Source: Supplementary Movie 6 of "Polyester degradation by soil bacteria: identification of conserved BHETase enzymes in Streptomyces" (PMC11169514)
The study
The authors look at how soil bacteria of the genus Streptomyces interact with BHET, a small building block of the plastic PET. They study a secreted enzyme annotated as lipase A (LipA), comparing wild-type S. coelicolor M145, a lipA knock-out, and knock-out strains given one of three lipA variants.

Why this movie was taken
It is one of a set of six (no bacteria, wild type, knock-out, S3, S5, S7). This one shows S7: the lipA knock-out carrying the variant from strain MBT92 (S92lipA) under the semi-constitutive pGAP promoter. Bacteria were precultured from spores, then put in liquid TSBS medium with BHET in a clear-bottom well. Single bright-field view, no fluorescent marker; the diamond-shaped particles are BHET. The paper does not say what the small round dots are. 40x magnification, 30 °C, one picture every 15 min; methods say 60 h, but the printed clock (h:min:s) runs to 68:45:00. Scale bar 10 µm.

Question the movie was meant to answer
What happens over time to the bacteria and to the BHET particles when this strain is present?

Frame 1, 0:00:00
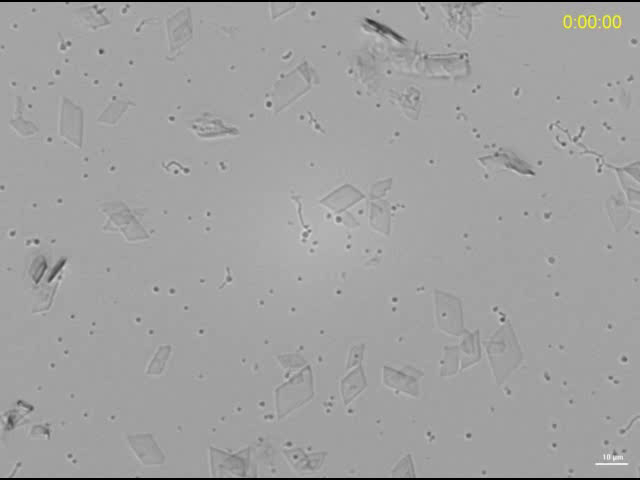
The system is a filamentous bacterium beside a solid ester. In *Streptomyces*, spores send out germ tubes that extend at their tips and branch into a mycelium, which secretes enzymes to digest food outside the cell. Here the knock-out's own lipA is replaced by S92lipA under pGAP, so LipA should be made without needing a BHET signal. In other work a *Streptomyces* PET hydrolase cut one ester bond of BHET to give MHET (PMC11485624); further hydrolysis would give terephthalate, with ethylene glycol released at each cut. Such an enzyme may attack dissolved BHET, with the crystals shrinking to replace it, or act at their surface. TSBS is rich, so growth alone would not show that BHET is being eaten.

At time zero the culture is sparse and young. Most hyphae are a few micrometres long; one germling in the close-up carries two short outgrowths on a round body, as a germinating spore would, and one longer, branched hypha already touches a crystal. The many dots, 1–2 µm across, are probably ungerminated or swollen spores: the well without bacteria lacks such a population, so they came in with the inoculum. BHET stands as thin plates about 8–19 µm long, mostly sharp-edged, with no clear sign of erosion yet.

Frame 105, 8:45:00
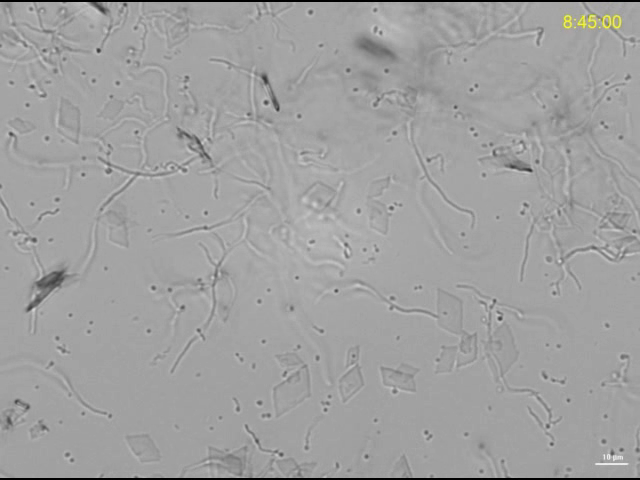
The culture has moved from germination into vegetative growth, with hyphae extending at their tips and multiplying those tips by branching. One round body sends out a tube that reaches about 8 µm at 3 h, 19 µm at 4.5 h and 45 µm at 7.5 h, 7–9 µm per hour, and a hypha near the lower left advances about 10 µm per hour around 8 h; *S. coelicolor* hyphae average about 6 µm per hour in other work (PMC3575473). The faster spread of the mycelium probably comes mainly from branches adding tips. Most dots have not germinated, and one short curled germling barely grows.

Several BHET plates shift or turn on edge as hyphae spread, probably pushed or simply loose. Erosion has also begun. A small lone plate with no hypha on it narrows where it lies, from about 15 to 5 µm² by 7:45, leaving a jagged core, and two other plates, one of them the largest, with a hypha lying across it, become serrated along an edge. Most larger plates still keep their outlines, so growth probably runs mainly on the rich medium. Plates without bacteria keep their size over the same hours, so plain dissolution is unlikely; loss away from hyphae suggests something secreted. The knock-out also roughens one plate, so LipA need not be the only agent.

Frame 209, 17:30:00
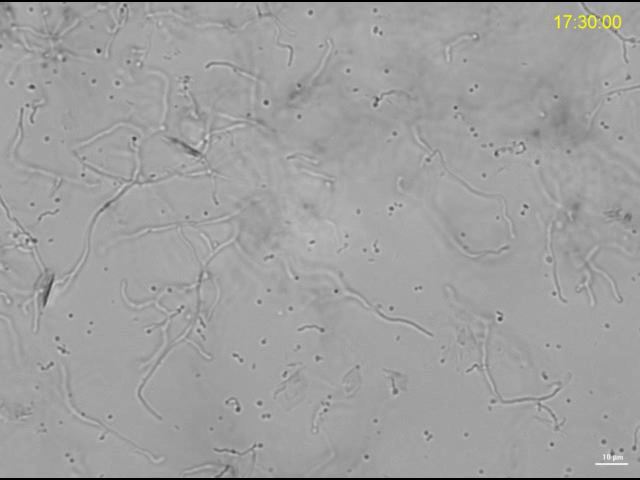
The BHET is now being lost across the whole field, and the mycelium slows before most of it goes, so crystal loss is not simply tracking hyphal spread. A branched hypha adds about 10 µm between 8:45 and 9:45 but only about 5 µm more by 17:30, a lower-left tip drops from about 8–10 to 3–4 µm per hour around 10 h, and the central hypha hardly lengthens. Depleted nutrients or oxygen, or acid from hydrolysis, might be responsible, but the brake acts while most plates are still well outlined.

Erosion that had touched a few plates becomes general from about 11:45. Of the central pair, one plate is scraps and the other a faint outline by 14:30, and by 17:30 only pale remnants and a few shrunken plates on edge are left. Plates away from visible hyphae fade as well as those in contact, which fits a diffusible agent. Plates without bacteria stay intact, so this is not plain dissolution, and the knock-out still holds most of its plates at 17:30, as expected if S92LipA speeds hydrolysis; its sparser early growth could add to that difference.

Most dots persist, so they are unlikely to be BHET. A few germinate late and stop: one under a lower plate makes a tube of about 4 µm by 11:45 and little more. *S. coelicolor* M145 spores are known to germinate unevenly, and some germlings stall (PMC5429633).

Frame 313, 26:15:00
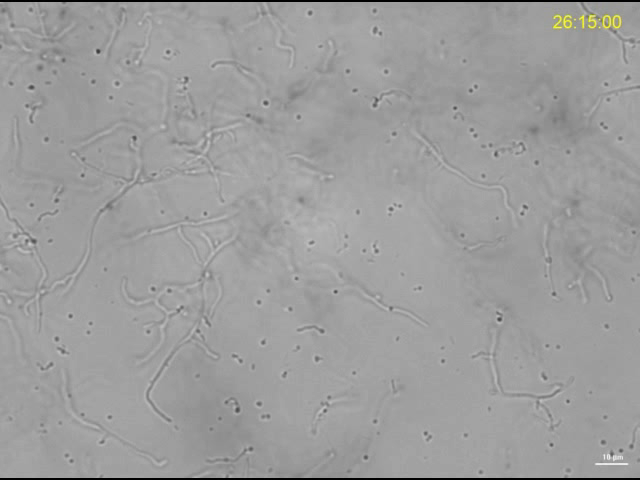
The last visible BHET is used up early in this interval, and the mycelium then sits almost still. The shrunken plate lodged among the hyphae at the left is only a faint trace by 18:45 and gone by 20:30, along with the pale remnants in the lower field. Their loss continues while growth is negligible, as expected if enzyme already secreted into the medium keeps hydrolysing dissolved BHET without new biomass. Plates without bacteria are still unchanged at 26:15, so bacteria are needed for this loss. LipA is not strictly needed: the knock-out also loses nearly all its plates by about 26 h, some 5–6 h later than here, presumably through another esterase; *S. coelicolor* encodes more than 50 putative lipolytic enzymes (PMC3292560). Bright field cannot show how much BHET remains in solution or which products form.

The branching pattern is essentially unchanged through 26:15. The long lower hypha shifts by about 3 µm but keeps its length, so it has moved rather than grown. Losing the crystals brings no new burst of growth, so the released products are not visibly fuelling expansion. The hyphae are probably near stationary phase; some turn paler or beaded, but drift out of focus could explain that, and clear lysis is not seen. One stalled germling loses its round body between 23:45 and 24:45 while its short tube stays. Most other dots outlast the crystals.

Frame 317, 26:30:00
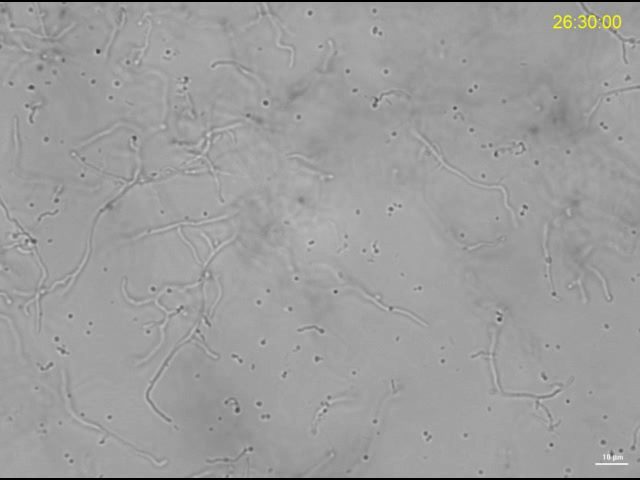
The mycelium stays at rest over this single 15-minute step. At the early rate of 7–9 µm per hour a tip would have gained about 2 µm, enough to see here, yet the long hypha in the close-up and its neighbours keep their length, bends and short side branches. This fits a culture probably at or near stationary phase, although so short an interval cannot exclude very slow growth. No BHET crystals reappear, and bright field cannot show whether S92LipA is still cutting dissolved BHET. No hypha visibly breaks or empties.

The one clear change is among the round dots: one of a touching pair is gone from beside its partner, and a single dot now sits about 14 µm away. It is probably the same particle drifting free, though another could have settled there. Nearly all the others hold their places, so most are probably stuck to the well bottom, as settled spores could be.

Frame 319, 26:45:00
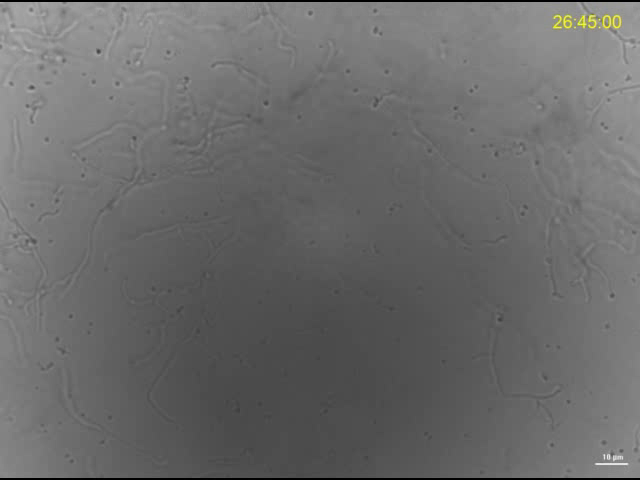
The mycelium shows no convincing growth or lysis in this step; what changed is the light reaching it. A broad, soft-edged shadow now covers the centre and lower field, and hyphae there fade together. The branched hypha on the right and the long one on the left keep their bends and side branches, and several dots under the shadow remain in place, including one on the central hypha that has nearly vanished. Cells dissolving would not fade this evenly within 15 minutes, so this is lost contrast, not hyphae emptying.

Something well out of focus in the light path probably casts the shadow: a floating mycelial clump would be the biological candidate, but a bubble or condensation fits equally well. Hyphae at the upper left and right look clearer and longer, but at 7–9 µm per hour a tip gains only about 2 µm, so they were probably there already, and altered focus or lighting reveals them. Earlier notes may therefore have undercounted the mycelium lying above or below focus. No BHET crystals reappear where the view is clear.

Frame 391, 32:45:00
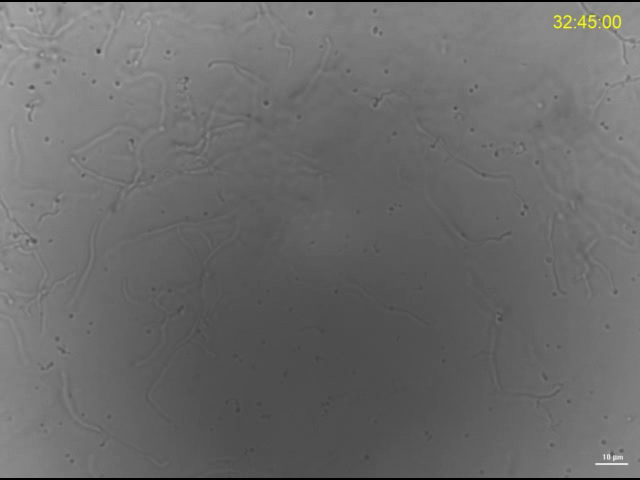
The mycelium remains at rest, now with much stronger evidence: in six hours a tip at its early pace would have gained roughly 40–55 µm, yet no hypha adds anything close to that and no new branches can be clearly made out. Tip extension has therefore almost stopped, probably because the culture is in stationary phase; whether nutrients, oxygen or acid set the limit is still not visible. Hyphae keep their outlines, so their walls have not broken down on a large scale, though bright field cannot tell living cells from dead ones.

A few filaments shift by about 2–4 µm, such as part of the long hypha right of centre, probably moving passively because they are only loosely attached. The central hypha that nearly vanished is visible again, confirming that it lost contrast rather than lysed. The shadow itself stays in place, which makes a freely drifting clump less likely. Where the view is clear, no BHET crystals re-form, and most dots stay put.

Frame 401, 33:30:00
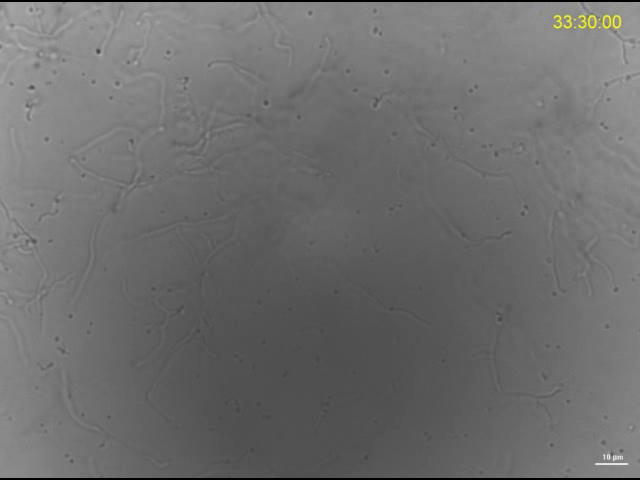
The mycelium stays at rest, and the dark, low-contrast area over the centre and lower field does not hide that. In 45 minutes a tip growing at its early pace would have gained about 5–7 µm, but the clearly visible ends, such as those of the curved hypha right of centre and the paired filaments at the far right, stay where they were. This adds modestly to the case for stationary phase, without showing what stopped growth or whether the cells remain metabolically active.

The small differences are in slack stretches: the upper part of the branched hypha at the lower right seems to lean differently by the end, and some segments sharpen or fade. Passive flexing or a slight change of focus explains these better than growth or lysis. Most dots hold their places and none sends out a clear germ tube. No BHET crystals re-form, though S92LipA activity on dissolved ester would be invisible here.

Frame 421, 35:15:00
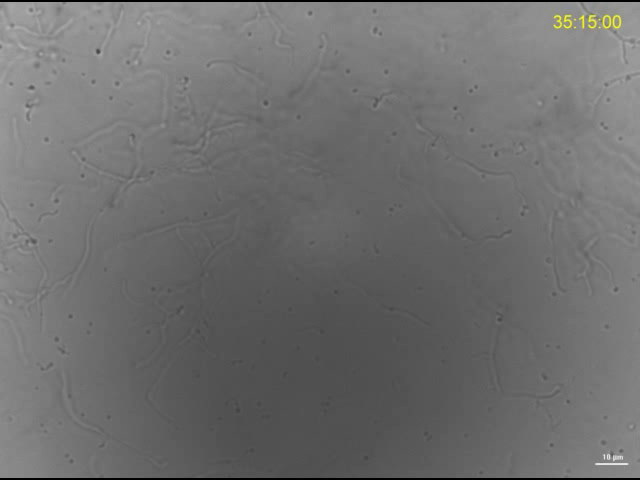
The mycelium remains essentially at rest, continuing the pattern expected of stationary phase. At its early pace a tip would have gained about 12–16 µm in this time, yet the clear ends of the curved hypha right of centre, the paired filaments at the far right and the isolated lower-left hypha stay within a micrometre or two of where they were.

The upper-left hyphae do move, but as a body. The triangular meshwork shifts by about 1.5–2 µm, and the lower part of the long hypha that hangs from it swings about 2–3 µm sideways toward the neighbouring branched hypha, back to roughly where it lay at 26:45. A swing that reverses an earlier one, without elongation, is passive flexing of loosely anchored hyphae and not growth. In the upper right, the stretch of filament running down to a pair of dots looks clearer, but it already lay along that path at the start of the interval, so focus explains it.

No hypha clearly lyses, and no BHET crystals re-form.

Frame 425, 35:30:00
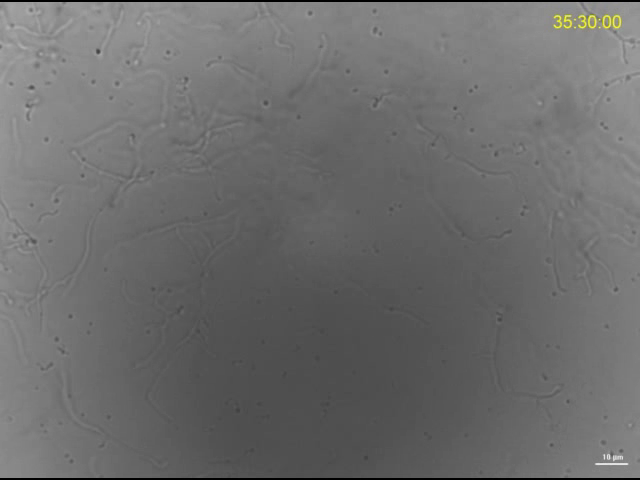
The mycelium stays at rest through this single 15-minute step, in keeping with stationary phase. At its early pace a tip would have gained about 2 µm, but the clear ends of the curved hypha right of centre, the paired filaments at the far right and the branched hyphae at the left hold their positions, and the long left hypha does not visibly continue its sideways swing.

What differs is which stretches can be seen. Side branches in the left-hand cluster look crisper, while a faint filament above the curved hypha drops out and the stretch running down to the pair of dots in the upper right pales. Gains and losses together within 15 minutes suggest a slight focus change across hyphae lying at different heights, rather than growth in one and lysis in another. The paling also weakens the possibility that this upper-right filament had recently grown. Most dots stay put, and no BHET crystals re-form.

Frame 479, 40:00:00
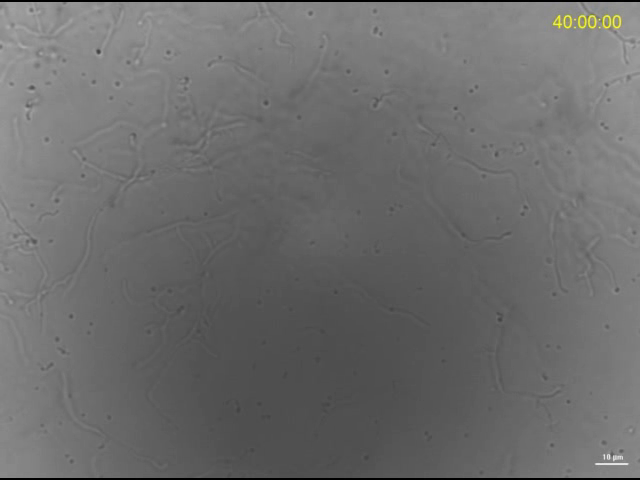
The mycelium stays at rest, and 4.5 hours is long enough to make this informative: at its early pace a tip would have gained about 32–40 µm, yet the clear ends of the curved hypha right of centre, the paired filaments at the far right and the branched hypha below them stay within a micrometre or two. This fits stationary phase, though bright field cannot separate resting cells from dying ones. *Streptomyces* on solid medium often follows arrest with aerial hyphae and spores, but nothing here shows such a step.

The stretch in the upper right running down to a pair of dots, which had paled, is clear again, and the faint filament above the curved hypha also returns. Meanwhile a side branch of the lower-right hypha sharpens and then fades, and the long tail of the left-hand cluster pales. Such reversals favour focus or slight flexing over regrowth and lysis. Most dots remain in place without germ tubes, and no BHET crystals re-form.

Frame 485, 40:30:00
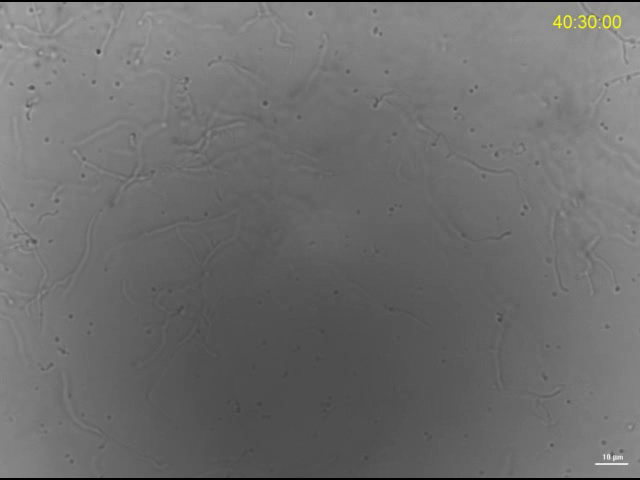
The mycelium stays at rest, which fits the stationary phase inferred earlier. A tip at its early pace would have gained about 4 µm in this half hour, yet the clear ends of the curved hypha right of centre, the paired filaments at the far right and the long lower-left hypha do not advance measurably. So short an interval cannot rule out very slow growth, or show whether the cells are still active.

Several stretches under the shadow lose contrast, including the central hypha, the upper arm of the curved hypha and the tail of the left-hand cluster. The central hypha has faded and returned before, so a change of focus or light is likelier than lysis. Near the top centre, a faint filament now seems to link a small branched germling to the hypha below it; a loose filament shifting or coming into focus is more plausible than new growth. Most dots stay put, and no BHET crystals re-form.

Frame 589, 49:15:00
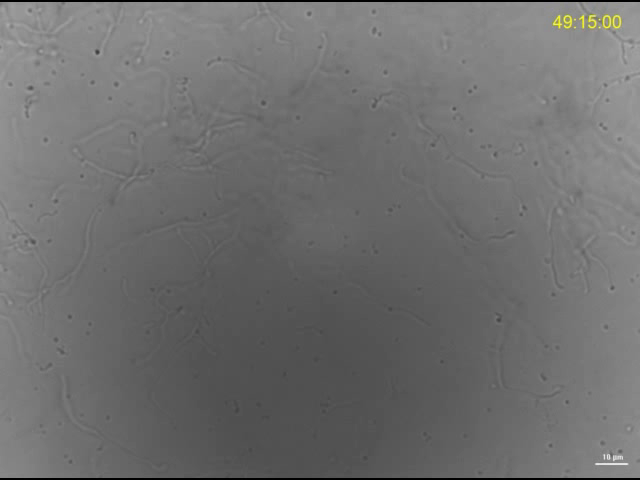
The mycelium remains arrested, and this is the longest test yet: in 8.75 hours a tip at its early pace would have gained about 60–80 µm, whereas the clear ends of the curved hypha right of centre and the paired filaments at the far right move only 1–2 µm. The triangular meshwork at the upper left also keeps its junctions and tips. Extension is therefore at most a few percent of the early rate, as expected in stationary phase, although living and dead hyphae could look alike.

Several right-hand filaments shift sideways by about a micrometre, probably passive drift of loosely held hyphae. The central hypha and the curved hypha's upper arm are clearer again, so their fading was not lysis. Faint strands also appear below the curved hypha and in the lower centre; focus changes probably reveal them, but slow growth of thin filaments cannot be excluded. Most dots stay ungerminated, and no BHET crystals re-form.

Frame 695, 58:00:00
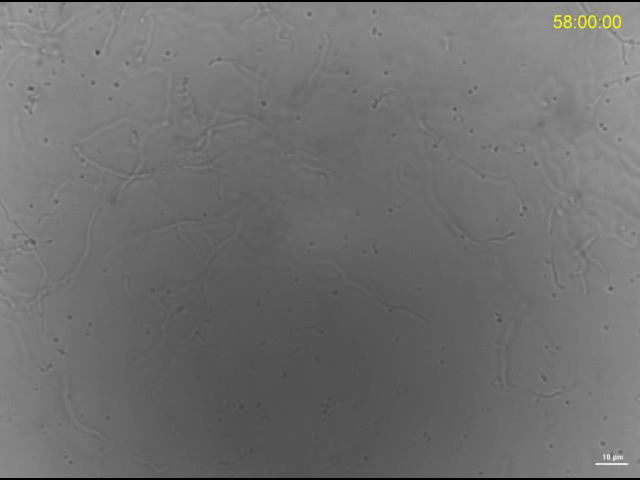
The mycelium stays arrested through another 8.75 hours, in which a tip at its early pace would have gained about 60-80 µm. The triangular meshwork at the upper left keeps its junctions and ends, and the curved hypha right of centre and the paired filaments at the far right show no measurable advance. Together with the previous interval, this makes a brief pause unlikely and fits lasting stationary phase, though dead hyphae with intact walls could look the same.

The movement left is sideways: the lower-right branched hypha and the long lower-left one shift by roughly 1-2 µm without lengthening, as loosely held filaments would. Some stretches pale, including the upper part of that lower-left hypha, while a thin strand below the left-hand cluster becomes easier to follow. Tilt or focus probably explains both, but gradual emptying of a few compartments cannot be excluded. Most dots stay ungerminated, and no BHET crystals re-form, so any BHET left is dissolved or outside this view.

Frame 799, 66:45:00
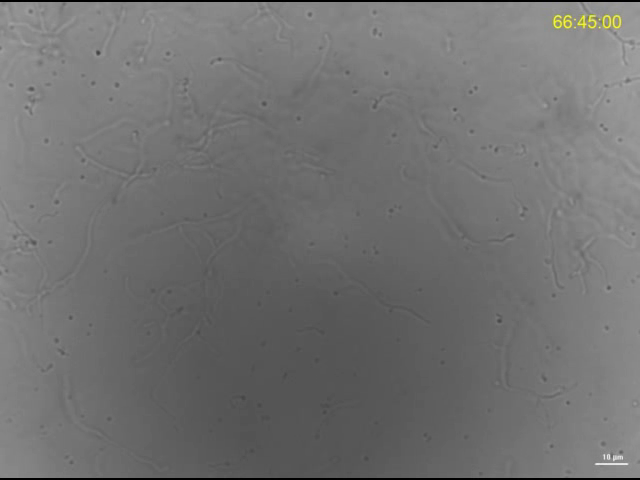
The mycelium stays arrested for a third stretch of 8.75 hours, so tip extension has now been negligible for about 40 hours. The triangular meshwork at the upper left keeps its junctions and ends, and the curved hypha right of centre ends at the same place, where early growth would have added about 60-80 µm. Resting cells in stationary phase remain the likeliest reading, but intact walls alone do not show that they are alive.

The central hypha, a thin strand in the lower centre and a side branch of the lower-right hypha become easier to follow, while the filament above the curved hypha pales midway. Opposite changes in neighbouring hyphae suggest focus or slight flexing, although local emptying of that paler stretch is possible. No fragmentation, spore chains or clear germ tubes appear. No BHET crystals have re-formed in view in the roughly 46 hours since the last was lost, as expected if the ester has been hydrolysed. Plates in the well without bacteria are still intact this late, so the medium alone does not dissolve them.

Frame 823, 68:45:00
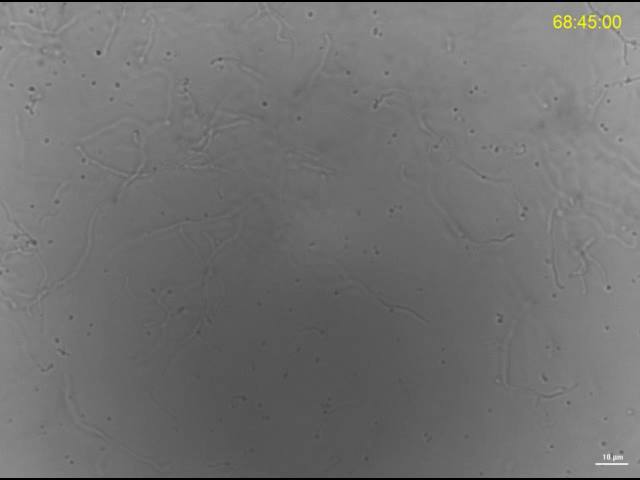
The mycelium ends the recording as it has stood for about 42 hours, arrested and probably in stationary phase. At its early pace a tip would have gained 14–18 µm in these two hours, yet the curved hypha right of centre, the paired filaments at the far right and the central hypha all end where they did. The upright arm of the lower-right branched hypha leans by about a micrometre, while a short side branch on it sharpens and then fades. The lower-centre strand and the left-hand cluster's tail pale again, as focus or flexing would produce, though local emptying remains possible.

No BHET crystals have re-formed in view some 48 hours after the last vanished, whereas plates without bacteria last to this same hour. The order of events, growth first, then field-wide crystal loss continuing as growth stopped, fits secreted enzyme hydrolysing dissolved BHET. S92LipA probably hastens it, but the knock-out's plates also disappeared, about 5–6 hours later, so LipA is not the only route. Most dots stay ungerminated; they came with the inoculum and are probably spores, as *S. coelicolor* M145 is known to leave a fraction ungerminated (PMC5429633).

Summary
*Streptomyces* grows as hyphae that extend at their tips, branch, and secrete enzymes into the medium. Here the lipA knock-out should make S92LipA from pGAP; such an esterase would be expected to cut BHET to MHET, terephthalate and ethylene glycol. At 0:00 germlings and short hyphae lay among BHET plates. Through 8:45 the mycelium spread, with tips extending about 7–10 µm per hour; most larger plates kept their outlines, but a small lone plate shrank to a jagged core and two others became serrated. Extension slowed sharply around 10 h. Erosion became general from about 11:45, including plates away from visible hyphae; the central pair was scraps and a faint outline by 14:30, and the last visible remnant was gone by 20:30. Extension was negligible from roughly 26:00 to 68:45, probably stationary phase. Hyphae kept their outlines without clear lysis or sporulation, although a shadow from 26:45 hid detail. The sequence fits secreted enzyme hydrolysing dissolved BHET, with the crystals dissolving to replace it.

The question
With this strain, the bacteria germinate, grow and branch for about 10 hours, then slow and stop, while the BHET particles disappear completely from view by 20:30 and do not re-form. Without bacteria the plates stay intact to 68:45, so plain dissolution is not the cause. The knock-out keeps most plates at 17:30 but loses them by about 26 h; the other two complemented strains clear theirs by about 19:30. S92LipA therefore probably speeds the loss by some 5–6 hours, but another activity of the bacteria also removes BHET. Each strain is one field, and the knock-out field filled with hyphae later, so part of the delay may be biomass. Wild-type plates thin out too, with a few left when that movie ends at 24:45. Bright field cannot show whether arrested hyphae are alive, or which products form.

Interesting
First, the knock-out also clears its BHET, only later. *S. coelicolor* encodes more than 50 putative lipolytic enzymes (PMC3292560), so a second esterase is likely; I am fairly confident that LipA is not the only route. Measuring BHET, MHET and terephthalate hourly against biomass, and adding cell-free supernatants of knock-out and S7 to fresh crystals, would separate enzyme from growth.

Second, small or thin plates erode from the first hours, even without touching hyphae, while larger ones go mostly between 11 and 20 h. Enzyme may accumulate slowly, and thin plates may simply show the loss first. Confidence is moderate; plate area and LipA activity followed together would test it.

Third, hyphal extension slows at about 10 h, before most crystals fade, and does not resume. Loss of crystals is therefore unlikely to be what stops growth, but acid from early hydrolysis, nutrients or oxygen remain possible. Growing the strain without BHET or in buffered medium, with viability stains, would tell.

Fourth, most round dots never germinate, a few germinate late and stall, and all outlast or are independent of the crystals. They are absent without bacteria, so they are probably spores. In other work a fraction of *S. coelicolor* M145 spores stayed ungerminated though viable, and some germlings stalled (PMC5429633); DNA and viability stains would confirm it here.

